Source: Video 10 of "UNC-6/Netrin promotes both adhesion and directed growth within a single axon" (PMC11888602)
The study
The authors film axons growing ventrally in living, levamisole-anaesthetised C. elegans larvae (L2 stage according to the methods) and test what the secreted guidance cue UNC-6/Netrin and its receptor UNC-40/DCC do at each stage of growth.

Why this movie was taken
To follow the axon of one neuron, HSN, together with endogenous UNC-6 tagged with mNeonGreen (UNC-6::mNG), in an unc-40(e1430) null mutant, which lacks the receptor. Video 9 is the wild-type counterpart. The growth cones chosen had already extended into the space between the ventral sublateral nerve cord and the ventral nerve cord; neither cord is labelled in the frames. Three panels: left, merge; middle and right, single channels in grey. From their appearance, magenta and the middle panel are the HSN membrane marker, and green and the right panel are UNC-6::mNG; the panels carry no channel labels. Airyscan imaging, stated as every 30 s for 30 min; the printed clock runs from 0.0 to 21.0 min in the usable frames. Scale bar 2 µm.

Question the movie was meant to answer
Without UNC-40, how does the UNC-6::mNG signal near the HSN growth cone behave over time, and what does the growth cone do?

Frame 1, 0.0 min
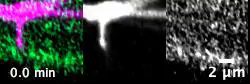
HSN is sending a short process ventrally, toward a region richer in UNC-6/Netrin but without the receptor UNC-40/DCC. Ventral cells normally secrete UNC-6, a laminin-related protein that can associate with extracellular matrix. In wild type, UNC-40 in the HSN membrane binds it and biases actin-based protrusion ventrally, guiding the axon to the ventral nerve cord. Receptor might also gather the ligand at the growth cone, so the null mutant tests whether UNC-6::mNG still collects there and whether protrusion still advances in an organised way. Other receptors or cues could support some outgrowth, as this axon has already left its starting level.

At 0.0 min, the membrane marker shows a thick, saturated part of HSN, probably its cell body, with a thinner neurite continuing along the body. From it a process extends roughly 3.5 µm ventrally, ending in a slightly swollen, compact tip with a very faint ventral extension but no broad, branched growth cone. UNC-6::mNG is grainy throughout the tissue and strongest in a ventral band, near its likely source. The tip is just reaching this band. Bright patches lie nearby, but similar ones occur far from the axon, so there is no clear UNC-6 enrichment at the growth cone. One frame cannot show whether the process is advancing, stalled or retracting.

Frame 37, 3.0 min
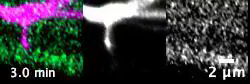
HSN makes no clear net ventral advance over these three minutes. The process still reaches only the edge of the UNC-6-rich band, and its sideways shift of under 1 µm is shared with the cell body, so it is mostly movement of the whole cell or animal rather than growth. The tip stays compact, now tilted slightly along the body axis. The faint ventral extension recurs, probably a fine filopodium, but does not thicken into a new stretch of axon. Membrane is thus probably still being pushed out without UNC-40, perhaps through other receptors or intrinsic actin activity, but that protrusion is not consolidated here. Three minutes is too short to call it a stall.

UNC-6::mNG stays strongest ventrally, so the band itself does not need UNC-40. Fine grain changes from one time point to the next, but beneath it the band holds steadier bright foci about 2.3 µm apart. HSN's process points into the gap between two of them, and over these minutes foci and axon shift together by about 0.7 µm, as parts of one moving tissue. No focus sits on the tip. This fits a loss of receptor-dependent ligand capture, although the grain could hide a weak, small cluster.

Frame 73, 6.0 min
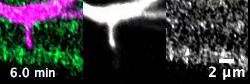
HSN still makes no net ventral advance over six minutes. The main shaft stays about 3–3.5 µm long, and its tip remains at the dorsal edge of the UNC-6 band. In other work, the HSN normally pauses and expands at the edge of the ventral muscle before its neurites invade the matrix beyond (PMC4019552), so six quiet minutes need not be a defect. The slight swelling and tilt at the tip give way to a straighter, more even shaft, probably a small redistribution of membrane, while the remaining sideways shift is shared with the cell body.

The faint ventral extension persists throughout this interval, rather than merely recurring, and at 6.0 min reaches some 2–3 µm beyond the tip, across most of the band. If it is a filopodium, HSN can hold membrane within UNC-6-rich territory without UNC-40, yet the thicker shaft does not follow. Failure to recruit actin behind it is one possible reason; nothing here reports actin.

The UNC-6::mNG foci keep their spacing along the band, and HSN's tip still lies in the gap between two of them. Ligand therefore looks anchored to the ventral tissue rather than gathered by the axon.

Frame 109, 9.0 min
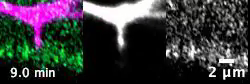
HSN still does not turn protrusion into axon growth: after nine minutes its shaft remains about 3 µm long, with its tip at the dorsal edge of the UNC-6 band. The faint ventral extension stays across most of the band, dimming and recovering without thickening, so contact with UNC-6-rich territory still does not bring the shaft forward. The process also moves roughly 1 µm along the body axis, about half of it in the last 30 s. Its root and the cell body's edge move with it, so this is displacement of HSN rather than steering. The root is more funnel-shaped and the tip slightly swollen at 9.0 min, probably passing changes in membrane distribution or focus.

The bright UNC-6::mNG patch beside the tip is one of the band's regularly spaced foci, and it has kept close to HSN since the start while both drifted slowly. In the last shift HSN moves about 0.65 µm and this focus only 0.1–0.2 µm, so the axon slides past it. The focus is thus held by the ventral tissue and not by the axon, as expected if no UNC-40 captures it, although rotation of the animal could also move the two layers unequally.

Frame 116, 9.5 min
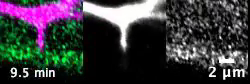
HSN's process still does not grow clearly in this half-minute. Its tip sits perhaps 0.3 µm further ventral and is more tapered, having lost its slight swelling. A small forward flow of membrane could explain this, but the UNC-6 band's ventral margin also seems to lie slightly lower, so tissue movement or a focus change could too. The roughly 0.4 µm shift along the body axis involves the root and cell body, continuing HSN's displacement. The ventral extension remains very faint and straight, so this contact is still not being consolidated into axon shaft.

UNC-6::mNG still forms the ventral band, but its foci are less distinct and run together into a broader bright stretch. The focus that lay beside the tip at 9.0 min has moved only about 0.3 µm and now contrasts less with its surroundings, probably because the tissue is moving during the scan. It was recognisable for nine minutes, so this blurring is weak evidence for loss of ligand. No comparable patch appears at the tip, consistent with ligand not being stably captured without UNC-40.

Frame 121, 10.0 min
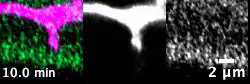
HSN's tip broadens without lengthening: membrane spreads along the distal shaft, but the process gains no ventral ground. The distal half widens from about 0.7 to 1.2 µm and becomes lopsided, with a blunt shoulder on one side and a short point on the other, while its end stays at the dorsal edge of the UNC-6 band. The root widens as well, from about 1 to nearly 2 µm. One guess is actin pushing membrane sideways, because no UNC-40 signalling confines protrusion to the ventral side. Rotation or smearing by motion explains the whole-process widening more simply: the root and neurite move with it by about 1.7 µm along the body axis, the largest jump so far, and the UNC-6::mNG grain looks streaked.

The ventral extension is patchy but about as bright as at 9.5 min, so its contact with the band is not clearly weakening. UNC-6::mNG looks more evenly spread along the band, its foci blurred, and the broadened tip carries no lasting match. More tip membrane has therefore not visibly gathered ligand.

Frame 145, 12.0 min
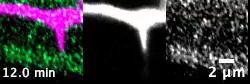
HSN's process again reshapes without growing: the broad, lopsided tip of 10.0 min narrows within 30 s, and by 11.0 min the process is a smooth wedge that then keeps its form. Its tip still stops at the dorsal edge of the UNC-6 band. The lost width was therefore not consolidated into a growth cone or branch. So quick a loss, just after the largest jump, makes motion or rotation a better explanation than a sideways actin push, though a brief protrusion remains possible. The wider root stays, as a lasting change in cell shape or viewing angle. The process moves another 0.6–0.9 µm along the body axis with its root, mostly before 11.0 min.

The ventral extension fades to its faintest at 11.0 min, losing about a third of its signal, then recovers and by 12.0 min runs straight for about 3 µm across the band, so this fading did not mark a lasting loss of contact. Membrane can thus probably still probe UNC-6-rich territory without UNC-40, but the shaft does not follow.

UNC-6::mNG foci become distinct again at nearly their former spacing, so the tissue pattern survived the jump; none sits on the tip or runs along the extension.

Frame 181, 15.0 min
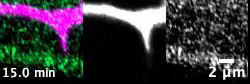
HSN's process sharpens a little without advancing: the wedge it already formed tapers slightly more over these three minutes, its distal part narrowing from about 0.7 to 0.5–0.6 µm while the root stays broad and funnel-shaped. Its tip remains at the dorsal edge of the UNC-6 band. Membrane may be shifting back toward the root, but rotation or a small focus change could produce so small a change. The further 0.4–0.5 µm shift along the body axis is again shared with the root.

The ventral extension keeps its brightness close to the tip but by 15.0 min is visible for a shorter distance into the band. Because its reach has varied and recovered before, this is not yet retraction.

A UNC-6::mNG patch lies just ventral to the tip, clearest at 14.5 min, but weakens by 15.0 min, while the regular foci elsewhere in the band remain. It could be a brief contact with ligand; it is not stable clustering.

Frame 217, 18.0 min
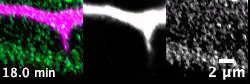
HSN still makes no ventral advance, and its tip holds its place at the dorsal edge of the UNC-6 band. Its process keeps the tapered form it had at 15.0 min, about 3 µm long from the cell body's margin to the tip. It was about 3.5 µm at the start; since the tip has kept its distance from the band's ventral margin, the difference comes from the root filling in ventrally and not from the tip retracting. The narrow end has lasted three minutes without collapse, so the taper may be a stable shape or a lasting change in viewing angle. Displacement along the body axis has slowed to about 0.2 µm. The ventral extension flickers between faint and barely visible, and remains faint at 18.0 min, so it has not matured into shaft. Some membrane is probably still maintained ahead of the tip without UNC-40, but no net growth follows.

UNC-6::mNG brightens at 17.0–17.5 min in a cluster just dorsal to the band, roughly 4 µm from the process, and is no longer distinct by 18.0 min. Unlike the band's regular foci, which persist, such brief clusters come and go away from HSN, making short-lived patches near its tip weak evidence of ligand capture.

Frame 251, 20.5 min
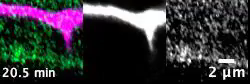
HSN's distal shaft loses membrane signal while its tip holds position: from 18.5 min the narrow end dims by about a quarter, whereas the root stays bright. The process is now just under 3 µm long, and its tip still lies at the dorsal edge of the UNC-6 band; the 0.3 µm shift along the body axis is shared with its root. At 18.5–19.0 min the ventral extension brightens by more than half, to its strongest so far, then by 20.5 min is faint and short again. Membrane may have moved briefly from shaft into the extension, or the process may have tilted so that the extension came into focus as the shaft left it; the shaft does not recover when the extension fades, so neither is settled. Even at its strongest, this extension did not become lasting ventral growth.

UNC-6::mNG is brightest at 20.5 min in a patch of the band 6–7 µm from the process. This is one of the regularly spaced foci, recognisable for about ten minutes, so it is a lasting feature of the tissue rather than a flicker. The band beneath the tip is comparatively dim. The strongest local signal therefore lies away from HSN and gives no sign of capture by the axon.

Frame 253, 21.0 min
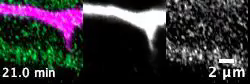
HSN does not grow or retract in this half-minute. Its process remains a tapered spike of just under 3 µm with a dim distal shaft and a broad root, its tip at the dorsal edge of the UNC-6 band and leaning very slightly along the body axis, a change too small to call steering. The ventral extension is faint but can be followed a little further into the band than at 20.5 min, within its usual flicker. Across the 21 min filmed, then, HSN without UNC-40 has kept a process and probably some fine protrusion, but has not turned either into ventral advance.

The bright UNC-6::mNG patch away from HSN looks more broken up, but its centre remains in place as one of the band's spaced foci. The pattern therefore belongs to the ventral tissue, although the tag alone cannot say what structure holds it. No comparable patch appears at the tip. In the wild-type counterpart, bright UNC-6::mNG clusters stay on the growth cone and move with it, so their absence here is consistent with a need for UNC-40 to gather ligand at the axon.

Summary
Ventral cells normally secrete UNC-6/Netrin. In wild type, UNC-40/DCC in the HSN membrane binds it and directs actin-based protrusion ventrally. Here HSN lacks that receptor. At 0.0 min its process already reaches about 3.5 µm ventrally, ending at the dorsal edge of a UNC-6-rich band, and its tip keeps that position relative to the band to 21.0 min. A very faint extension, probably a filopodium, crosses part or most of the band, fading (11.0 min) and brightening (18.5–19.0 min), but never thickens into shaft. The tip broadens at 10.0 min and narrows within 30 s, most likely through motion or rotation; the root stays wider. The process then becomes a tapered spike, shortened to about 2.9 µm as the root fills in ventrally, and its distal shaft dims from 18.5 min. HSN shifts some 6 µm along the body axis, root and process together, so this is displacement rather than steering. The UNC-6::mNG band persists and carries foci about 2.3 µm apart that last for many minutes. They drift with the tissue, and HSN slides past them around 9 min. Some protrusion therefore probably survives without UNC-40, but does not become axon growth in this time.

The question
Without UNC-40, UNC-6::mNG shows no lasting enrichment at the HSN tip: signal over the process averages about 0.85 times its surroundings. In the wild-type movie the same comparison gives 1.3–2.1 at every time point, with clusters on a broad, several-legged growth cone. The mutant tip forms no such growth cone and makes no net ventral advance (compare 0.0, 9.0, 18.0 and 21.0 min). However, the wild-type growth cone also gains no clear ground on the surrounding tissue in 30 min, and HSN normally pauses beside the ventral muscle (PMC4019552), so the lack of advance cannot by itself be blamed on losing UNC-40. The movie thus answers the clustering half well and the growth half only partly, from one axon per genotype. In other work only about 6% of unc-40(e1430) HSNs first protrude ventrally, against 96% in wild type (PMC4198195), so this ventral process may not represent most mutant axons.

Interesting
1. HSN's faint extension repeatedly enters UNC-6-rich territory without consolidating. UNC-40 may be needed to stabilise protrusions more than to start them. Low to moderate confidence; it could be out-of-focus membrane. Test: image F-actin and membrane volumetrically in mutant and wild type, measuring filopodial lifetimes over hours.

2. HSN's root fills in ventrally while its tip holds, and the distal shaft later dims as the extension briefly brightens. Membrane may be redistributing along the process while the tip stays attached. Low confidence, because rotation or a focus change could do this. Test: 3D imaging with microtubule and adhesion markers, using a neighbouring cell as reference.

3. The UNC-6::mNG band carries regularly spaced, tissue-bound foci without UNC-40. Ligand may be held by repeated structures in the ventral matrix, perhaps where muscle attaches to epidermis. High confidence in the pattern, low in its identity: autofluorescence is possible. Test: image untagged animals, co-image perlecan or muscle attachments, and photobleach single foci.

